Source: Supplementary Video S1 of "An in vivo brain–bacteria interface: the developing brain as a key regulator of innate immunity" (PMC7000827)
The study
The authors use Xenopus laevis embryos, some injected with pathogenic E. coli and some with the brain, a piece of spinal cord or the tail bud removed, and examine survival, immune cells, nerves and gene expression.

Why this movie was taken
It shows the transgenic line used to see immune cells in living embryos. One xlurp::GFP embryo at stage 26 is filmed; GFP, driven by the lurp1 promoter, marks myeloid cells (described in the paper, for later stages, as mainly monocytes/macrophages and granulocytes/neutrophils). The image is a single greyscale panel, in which bright signal is presumably GFP. The caption mentions no infection or surgery, so the embryo may be untreated, but this is not stated. The movie covers 3 h 30 min (361 frames, so about 35 s apart if evenly spaced); the caption also gives 5 fps. No clock or scale bar is visible in the first and last frames. Orientation is not stated; the paper's still images have rostral left and dorsal up.

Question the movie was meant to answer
Where are the GFP-labelled cells in the embryo, and what do they do over time?

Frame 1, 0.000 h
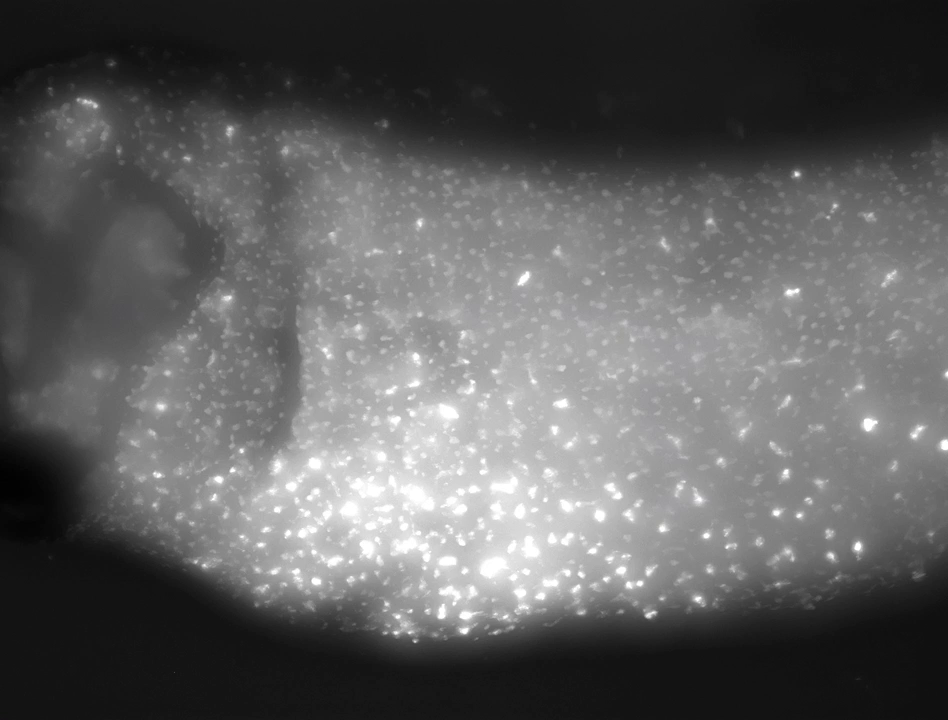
In this stage 26 embryo, myeloid cells appear to be dispersing from a ventral source, although a single frame cannot show movement. The eye region and the dark patch below the head, probably the cement gland, place the head at one end and the belly along the lower margin. The brightest GFP cells crowd the anterior belly just behind the head and become sparser toward the back and tail. That fits what is known from other work: the first Xenopus myeloid cells arise in anterior ventral mesoderm and crawl through the tissues before circulation begins, which at this stage it has not. They then serve as early phagocytes, patrolling and responding to wounds and microbes.

Many outlying cells on the flank are elongated or irregular, some with short processes, as expected of crawling cells, while many in the ventral crowd look rounder and more compact, though glare there hides outlines. A few bright cells already lie in the head and dorsal flank. The much dimmer, fairly evenly scattered spots could be weakly expressing myeloid cells, or epidermal cells with low reporter activity or autofluorescence.

The movie will test whether the bright cells travel, in which directions, and whether the ventral population thins as distant tissues fill. Nothing here indicates a wound or infection focus.

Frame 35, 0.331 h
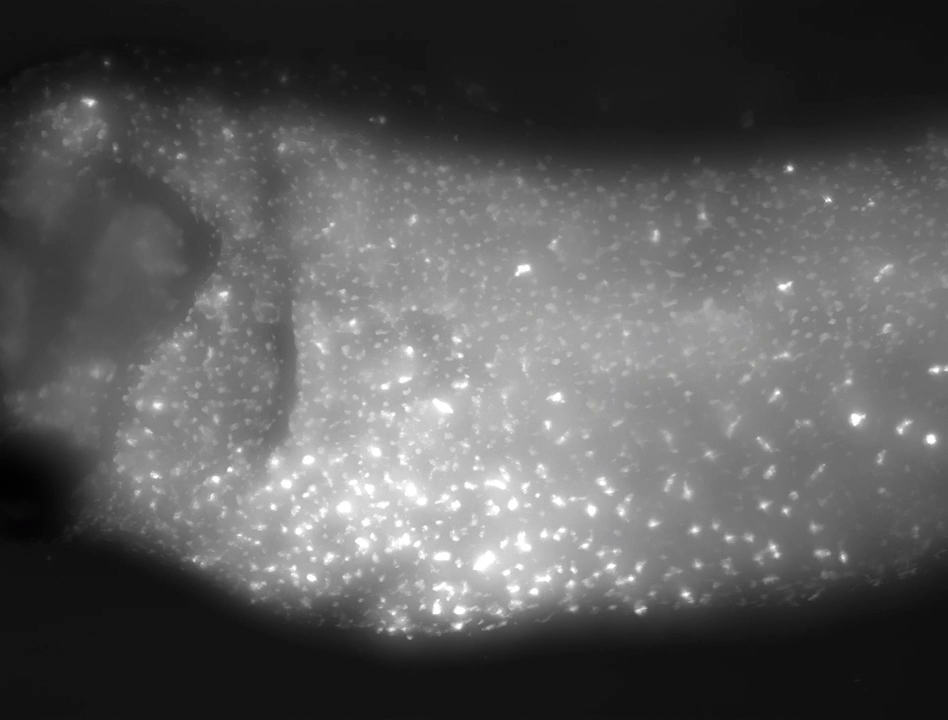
The myeloid cells are changing shape and moving locally, but there is no mass emigration from the anterior belly in these 20 minutes. Most bright cells keep their neighbours and shift together slightly toward the head and back, more so toward the tail. That graded shift is probably the growing embryo bending or turning, not migration.

Against it, a few cells act on their own. On the posterior ventral flank, one myeloid cell stretches dorsoventrally, then ends up roughly a cell length further ventral relative to its neighbours. In the head, a linear bright cell (or chain of cells) near the top holds its shape for most of the interval, then shortens into a compact spot. Extension and retraction like this suggest actin-driven crawling and probing.

The dim spots largely hold their pattern, which favours stationary epidermal cells over motile myeloid cells. The ventral glow is weaker, possibly from bleaching, so it does not show that the source is emptying.

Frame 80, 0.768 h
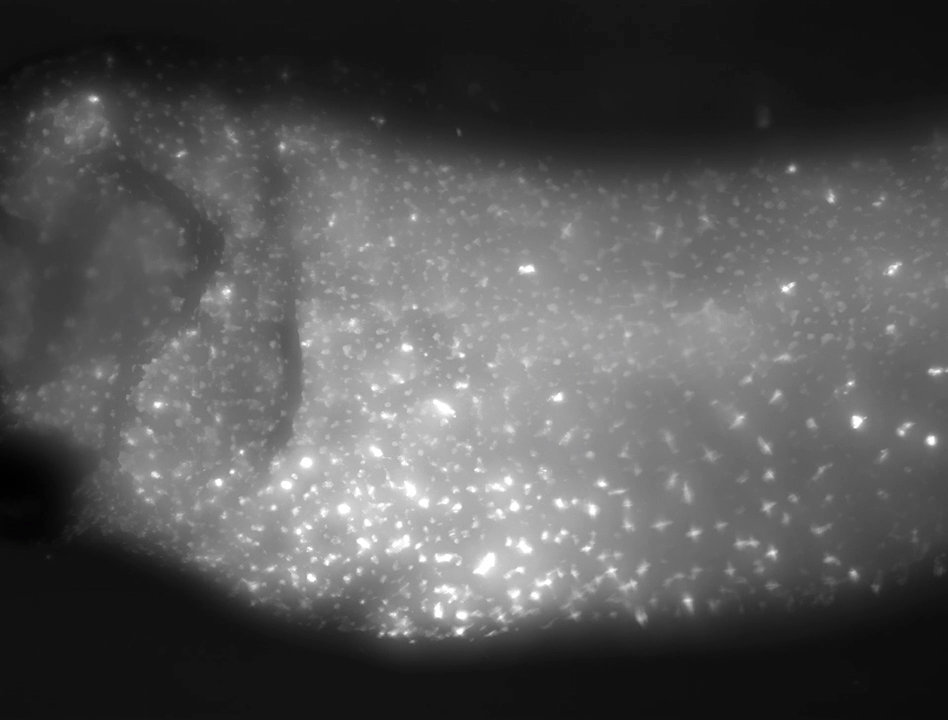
The myeloid cells mostly hold their territories, and only a few visibly shift or make contact. At the posterior edge of the anterior belly crowd, an elongate body resolves into two, and its ventral part ends up about one body length further ventral within these 26 minutes. On the posterior belly, two neighbouring cells draw slightly closer and stay linked as a dumbbell, and another cell near the margin continues ventrally and tailward. Parting, touching and crawling of this kind fit motile cells working through the tissue under the epidermis, although overlap at different depths could also make bodies join or part.

Many other cells on the posterior belly become star-shaped together. Their arms point in the same directions from cell to cell while the area loses sharpness, so this is probably a focus effect and not newly grown protrusions.

The anterior belly stays sharper. Most cells there remain compact, and its large bright bodies hardly move. There is no clear outward stream from the crowd and no convergence on one site, so over this interval the ventral population is neither emptying nor being recruited elsewhere.

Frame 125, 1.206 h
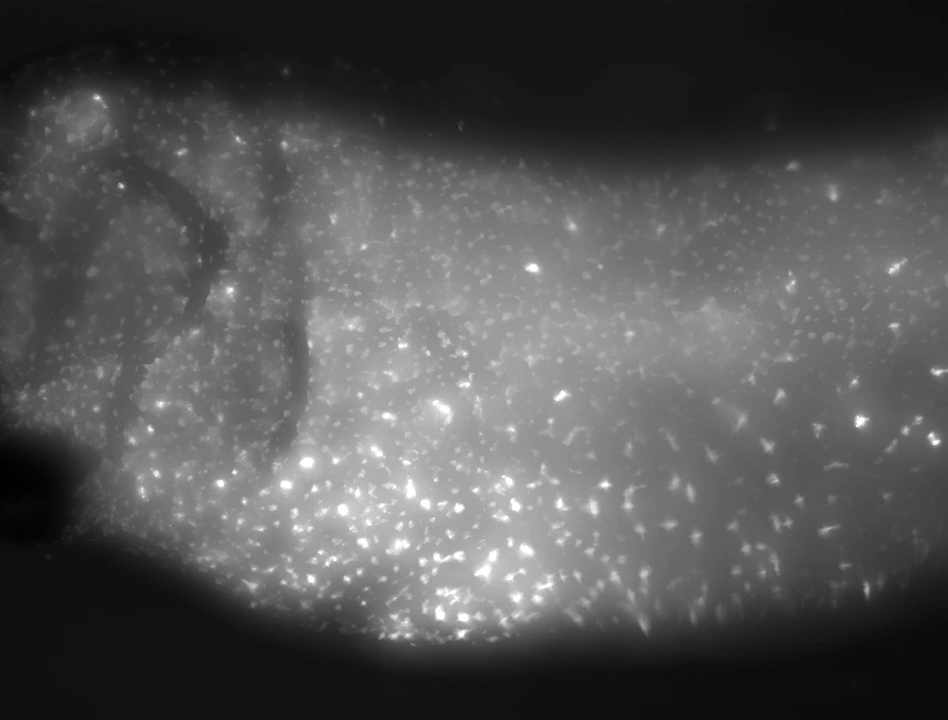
The myeloid cells now show individual changes that a shift of the whole embryo cannot explain, although most still hold their territories. In the anterior belly, the largest bright body narrows at a waist from about 0.9 h and becomes two unequal lobes by the end. This could be a cell dividing or two closely pressed cells starting to part; the glare that hid its interior earlier prevents a choice. A smaller cell nearby elongates, and the crowd does not visibly thin.

On the posterior flank, a stretched cell turns along the head-tail axis and advances tailward by about 12 pixels more than the tissue around it, roughly one body width or more, which favours crawling. On the mid flank, one dim cell bends into an arch. Further back, the star shapes and the dorsoventral lengthening along the belly margin are shared by many cells and sharpen into one common orientation, so they probably reflect focus at the curved surface.

Just dorsal to the eye, a faint spot brightens steadily in place. It could be a myeloid cell rising from deeper tissue or a resident cell making more GFP, but dim spots over the eye sharpen at the same time, so a change in focus is likely to contribute. No cells gather around it, so nothing suggests a wound-like recruitment site.

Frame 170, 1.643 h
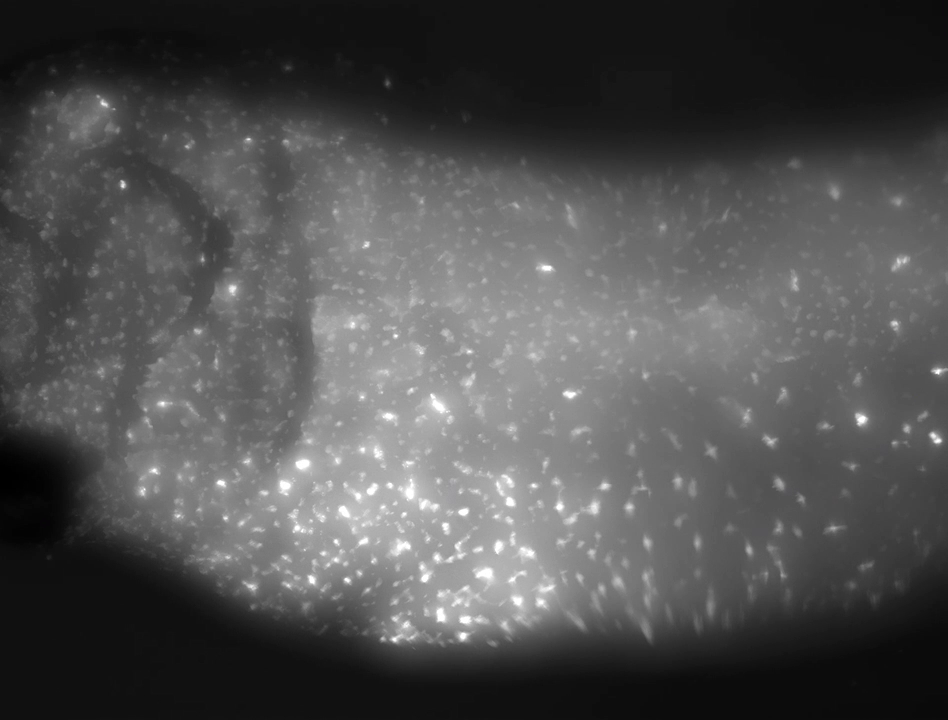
Two pressed bodies in the anterior belly now come apart, while a few myeloid cells crawl and the rest probe in place. The two lobes of the largest bright body separate at about 1.3 h. The larger ventral body becomes compact and keeps its place, and the smaller dorsal one starts to shift dorsally. With the waist first seen about 25 minutes earlier, this fits either the end of a cell division or two neighbours letting go of each other; the movie has no nuclear marker to decide.

On the mid flank, a bright cell shifts tailward by a little less than half a body length relative to the tissue, spread over the whole interval. Another, further ventral, turns along the head-tail axis, while the large rod-shaped cell just anterior to it barely moves. On the posterior flank, the stretched cell keeps advancing tailward, by about 15 pixels beyond tissue drift. Such differences between neighbours favour individual crawling over embryo bending, though a few cells do not make a stream.

The crowd remains dense. Behind it, cells along the belly margin all look drawn out dorsoventrally, which is more likely blur at the curved edge than guidance by tissue.

The bright spot just dorsal to the eye stays put, which favours a resident or settled cell over one passing through.

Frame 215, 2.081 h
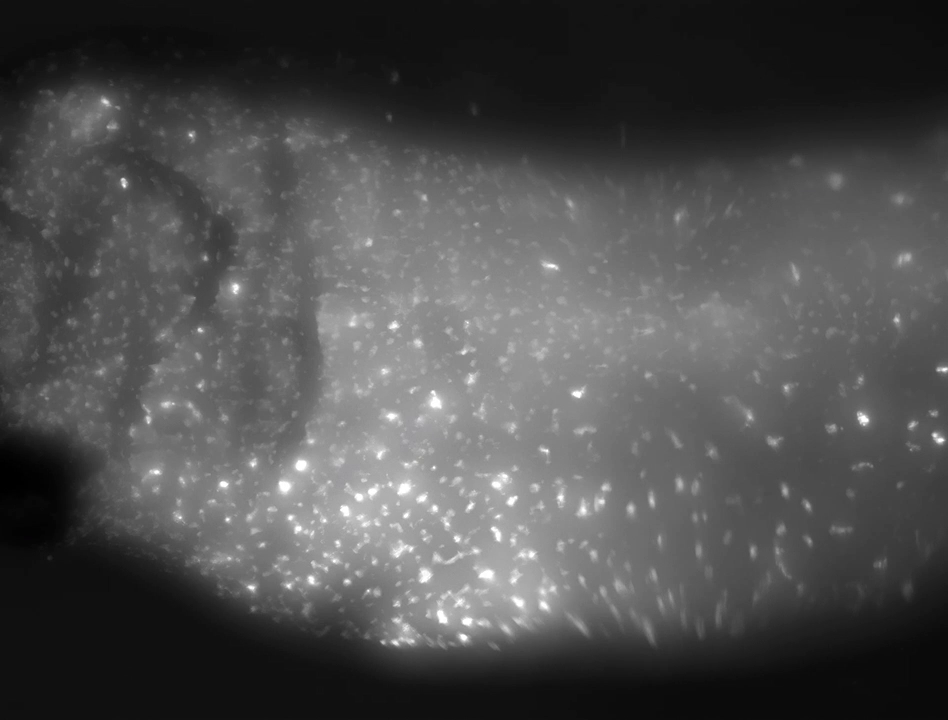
The myeloid cells are still remodelling and briefly contacting each other, and a few keep crawling. In the anterior belly, the smaller of the two bodies that parted lengthens and moves dorsally by nearly one body length, while the larger one only follows the slow drift of the tissue. This separation makes a retracted protrusion unlikely and shows that cells can travel within the crowd. At the crowd's posterior edge, a few bright cells form a continuous bent chain for roughly the first half of the interval, then separate into distinct compact or upright bodies. Protrusions probably touched and retracted, although overlap at different depths could look the same. Deeper in the crowd, a thin wavy strand appears mid-interval and persists; it may be one stretched cell or two cells in a row. The crowd stays dense.

On the mid flank, the large oblique cell gathers into a more compact, triangular form while holding position. The cell that was creeping tailward continues at about the same slow pace. Just dorsal to the eye, the settled spot now shows two lobes.

Dim spots near the dorsal margin also look drawn out dorsoventrally, and several posterior cells blur. Curvature and focus therefore probably explain most of the alignment seen along the belly margin too.

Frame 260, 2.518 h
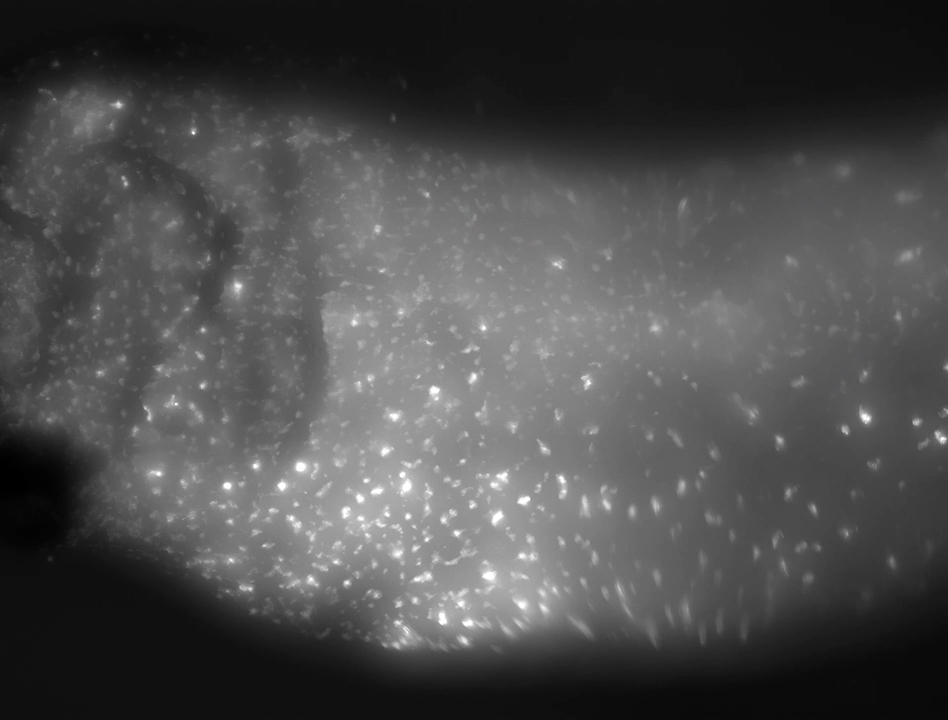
A few myeloid cells are now clearly crawling while the population as a whole stays put. On the mid flank, behind and above the anterior belly crowd, the cell that had been creeping tailward extends a process dorsally and toward the tail, then stretches into a two-lobed form, and by the end has gathered into a smaller star shape about one body length along that path. Its neighbours shift less, so embryo drift alone does not explain it. The order suggests actin-driven protrusion followed by rear retraction.

Within the crowd, the smaller of the two bodies that parted earlier travels another body length dorsally, lengthening and then compacting again, while its former partner stays. This is the clearest sustained movement inside the crowd, yet the crowd shows no clear thinning. The wavy strand persists, making a brief chance contact less likely.

In the head, the bright cell near the top margin creeps tailward relative to nearby spots. Just dorsal to the eye, the two-lobed spot resolves into two touching bodies, either a cell dividing or two cells that had been overlapping. Steps in different regions look like individual patrolling, not recruitment to one site.

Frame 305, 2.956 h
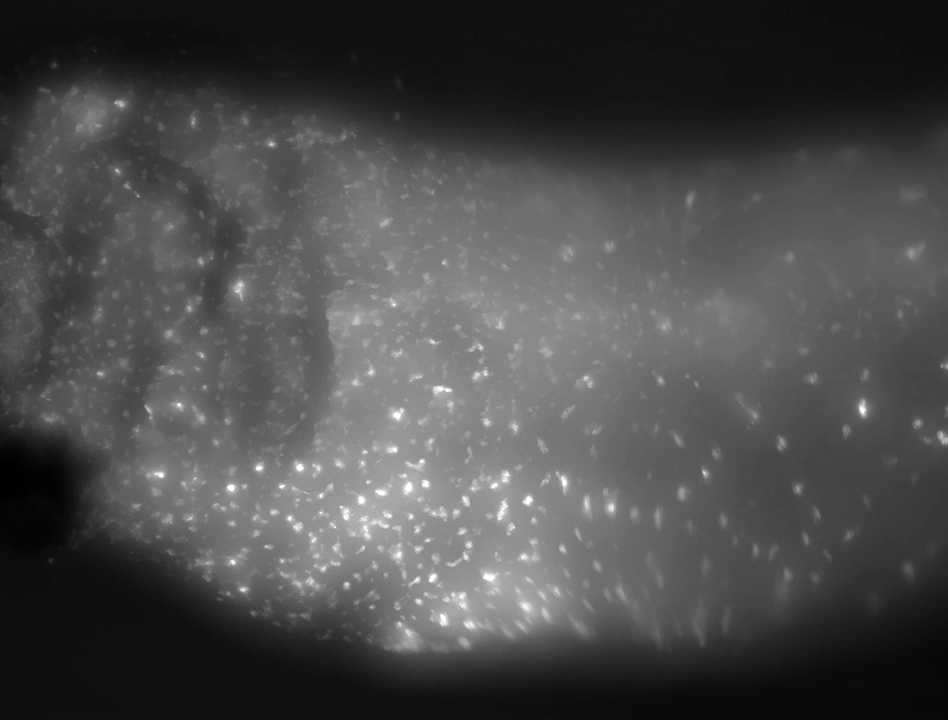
A pair of labelled bodies beside the eye comes apart, while most other myeloid cells reshape in place. Just dorsal to the eye, the two touching bodies separate along one line. One moves a short way dorsally and forward and rounds up; the other extends a thin, beaded process in the opposite direction. Moving apart in this way fits either daughters of a division or two cells repelling after contact, as contact inhibition of locomotion would produce; the movie cannot tell which.

Above the anterior belly crowd, a compact bright cell gradually extends along the head-tail axis into an irregular bar, without clearly leaving its place, as expected of actin-driven spreading and probing. Within the crowd, the body that had travelled dorsally slows and stays compact until late, then lengthens and looks uneven, perhaps ruffling or overlapping a neighbour. The wavy strand shortens near the end, so it was probably a temporarily stretched cell or two cells in contact, not a fixed structure.

At the head-belly boundary, two very bright rounded bodies dim and look smaller without moving away. They may have sunk deeper or flattened; GFP loss is also possible.

Behind the eye, a settled bright cell becomes elongated and sends out a short ventral process while holding position, so staying put does not mean it is inactive. The ventral crowd remains dense, with neither clear outward streaming nor gathering at one site.

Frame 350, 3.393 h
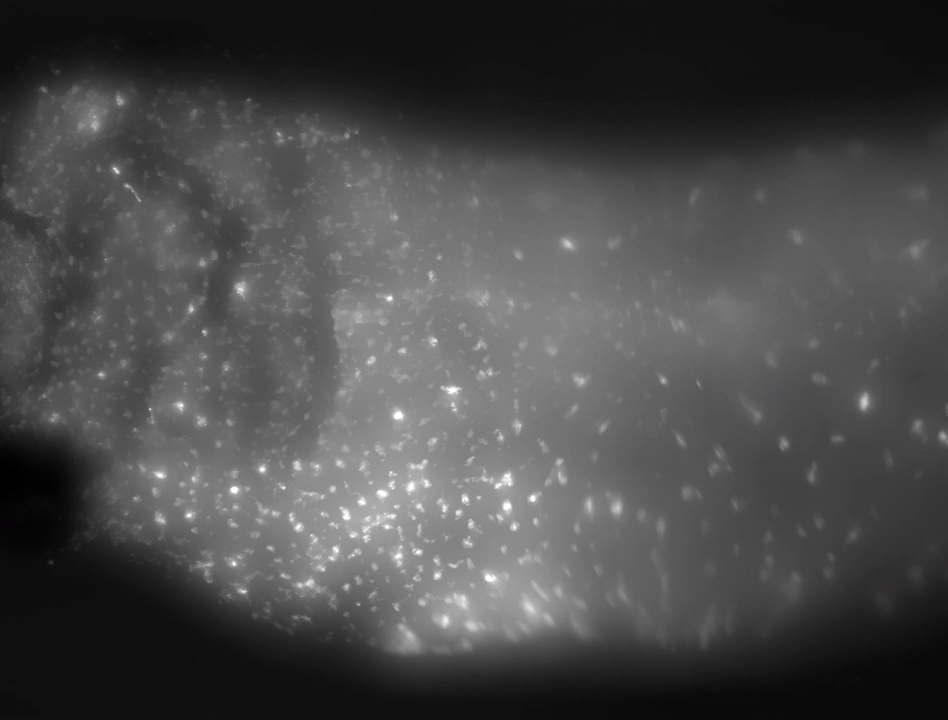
The myeloid cells reshape, touch and part locally, with only short steps. At the posterior edge of the anterior belly crowd, two cells already converge like the limbs of an inverted V. By about 3.15 h a small bright body appears between their tips, closing the V, which then persists. Separate bodies meeting at their tips fit this better than one cell with two protrusions, though overlap in depth remains possible. Nearby, the large uneven body draws in to a rounded form, and by about 3.25 h a smaller bright piece lies separate on its ventral side. This may be a neighbour that had been overlapping, a shed fragment or an unequal division. Cells just dorsal to it cluster more closely, perhaps in contact.

The bar-shaped cell above the crowd becomes more branched and edges about half a body length tailward relative to its compact neighbour, so its spreading probably preceded slow crawling. On the dorsal flank, one ragged cell becomes compact and bright early and stays so, probably by rounding up or coming into focus. Beside the eye, the thin process lengthens into a slender strand, clearly separate from the round body it left.

The crowd remains dense, with no gathering site. Mass emigration from the belly is therefore unsupported here, although slow or earlier spread by individual cells remains possible.

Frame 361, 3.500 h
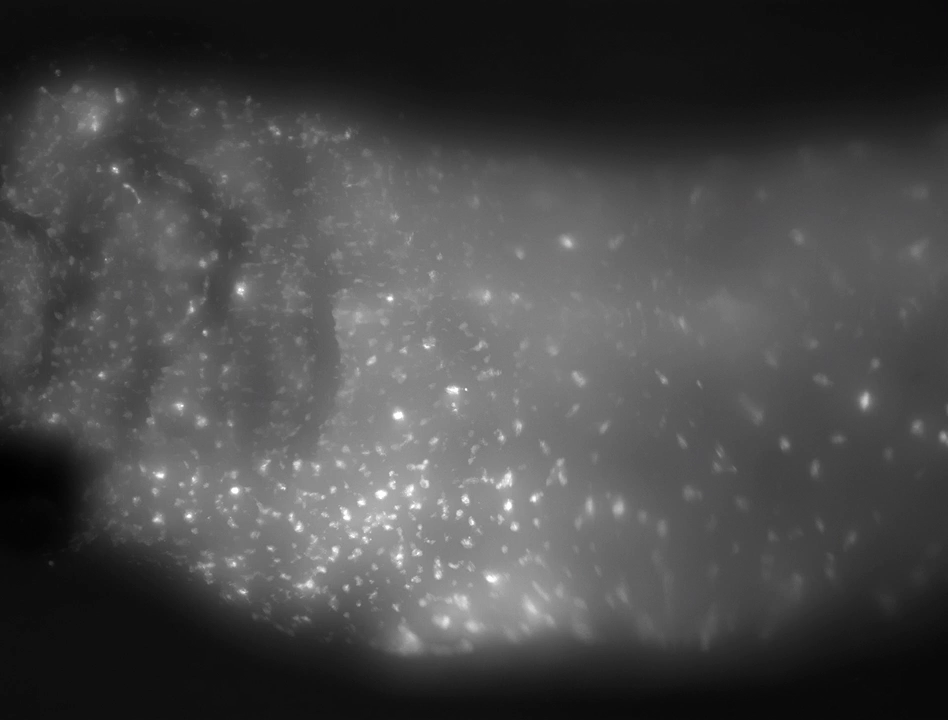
The myeloid cells keep probing in place, and these last six minutes are long enough for changes at cell edges but not for visible redistribution. Just above the anterior belly crowd, a compact cell gradually loosens into a bent, crescent-like form, consistent with actin-driven spreading. The bright branched cell behind it barely moves. A tiny bright point appears on its tailward side midway and persists, while the small spots just ventral to it dim only slightly. These could be tips of thin protrusions or shed fragments; no connecting process is resolved.

The inverted V holds its shape, so the contact among its members is fairly stable at this scale. Beside the eye, the round body and the curved strand remain separate and in place.

Over 3.5 hours the GFP-labelled cells stay densest in the anterior belly and sparser elsewhere. They reshape within minutes, some pairs part, and a minority crawl one or more body lengths, mostly dorsally within the belly and tailward on the posterior flank, without evident recruitment to one site.

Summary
In this stage 26 embryo, lurp1-driven GFP shows a dense myeloid population in the anterior belly and sparser bright cells over the flank and head. In other work, Xenopus embryonic myeloid cells start leaving the anterior ventral blood island around stage 20 and populate the whole embryo by stage 27, crawling between tissues before circulation begins (PMC13661273). The movie probably catches the late part of that spread. The crowd keeps its density, and most of its cells stay with the surrounding tissue: spots followed for an hour or more typically shifted about a third of a body length relative to it. A minority moved further. The clearest is one of two bodies that parted in the belly at about 1.3 h: it travelled at least two body lengths dorsally by about 2.5 h while its partner stayed. On the mid flank, a cell crept tailward from about 1.2 h and then took a larger dorsal-tailward step by 2.5 h. On the posterior flank, a stretched cell crawled tailward from about 0.8 h.

Star shapes on the posterior belly, and the parallel streaks that replaced them, mostly reflect progressive defocus. The best evidence for remodelling comes from the anterior belly, which stayed sharper.

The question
The movie answers this partly. Location is clear at 0.000 h: the brightest cells concentrate in the anterior belly behind the head, with scattered cells on the flank and head. That gradient persists at 3.500 h. Behaviour is mostly local probing, contact and parting, with slow crawling by a few cells. On the posterior flank, cells that outpaced the tissue went tailward far more often than headward, a hint of continued dispersal, but there was no mass outward stream and no gathering site. Turning, defocus and dimming limit counts and tracks, especially toward the tail, and there is no scale bar for speeds. The movie cannot separate macrophages from neutrophils, establish what the dim spots are, or show whether any cell engulfs anything.

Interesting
First, labelled bodies part in pairs: the large belly body narrows from about 0.9 h and splits by 1.3 h, and the spot beside the eye becomes two-lobed by 2.1 h and separates into a round body and a thin strand by 2.96 h. Division is possible. So is repulsion after contact: contact inhibition of locomotion has been proposed to help these cells leave their source (PMC13661273). Overlapping cells drifting apart is a third possibility; confidence in any one is low. A nuclear label with two-colour mosaic membranes, imaged in three dimensions, would decide.

Second, numerous dim spots lie fairly evenly across the skin, unlike the clustered bright cells. They could be epidermal cells with weak reporter activity or autofluorescence, or weakly expressing myeloid cells; I favour epidermal cells with low confidence. Imaging non-transgenic siblings and co-staining for myeloid and epidermal markers would test this.

Third, many small labelled spots become visible over the eye region by 2.081 h, where few were resolved at 0.000 h. They sharpen while the tail blurs, so a shift in focus as the embryo turns probably explains most of this; some colonisation of the head is not excluded. Confocal or light-sheet stacks with photoconverted belly cells would distinguish these.

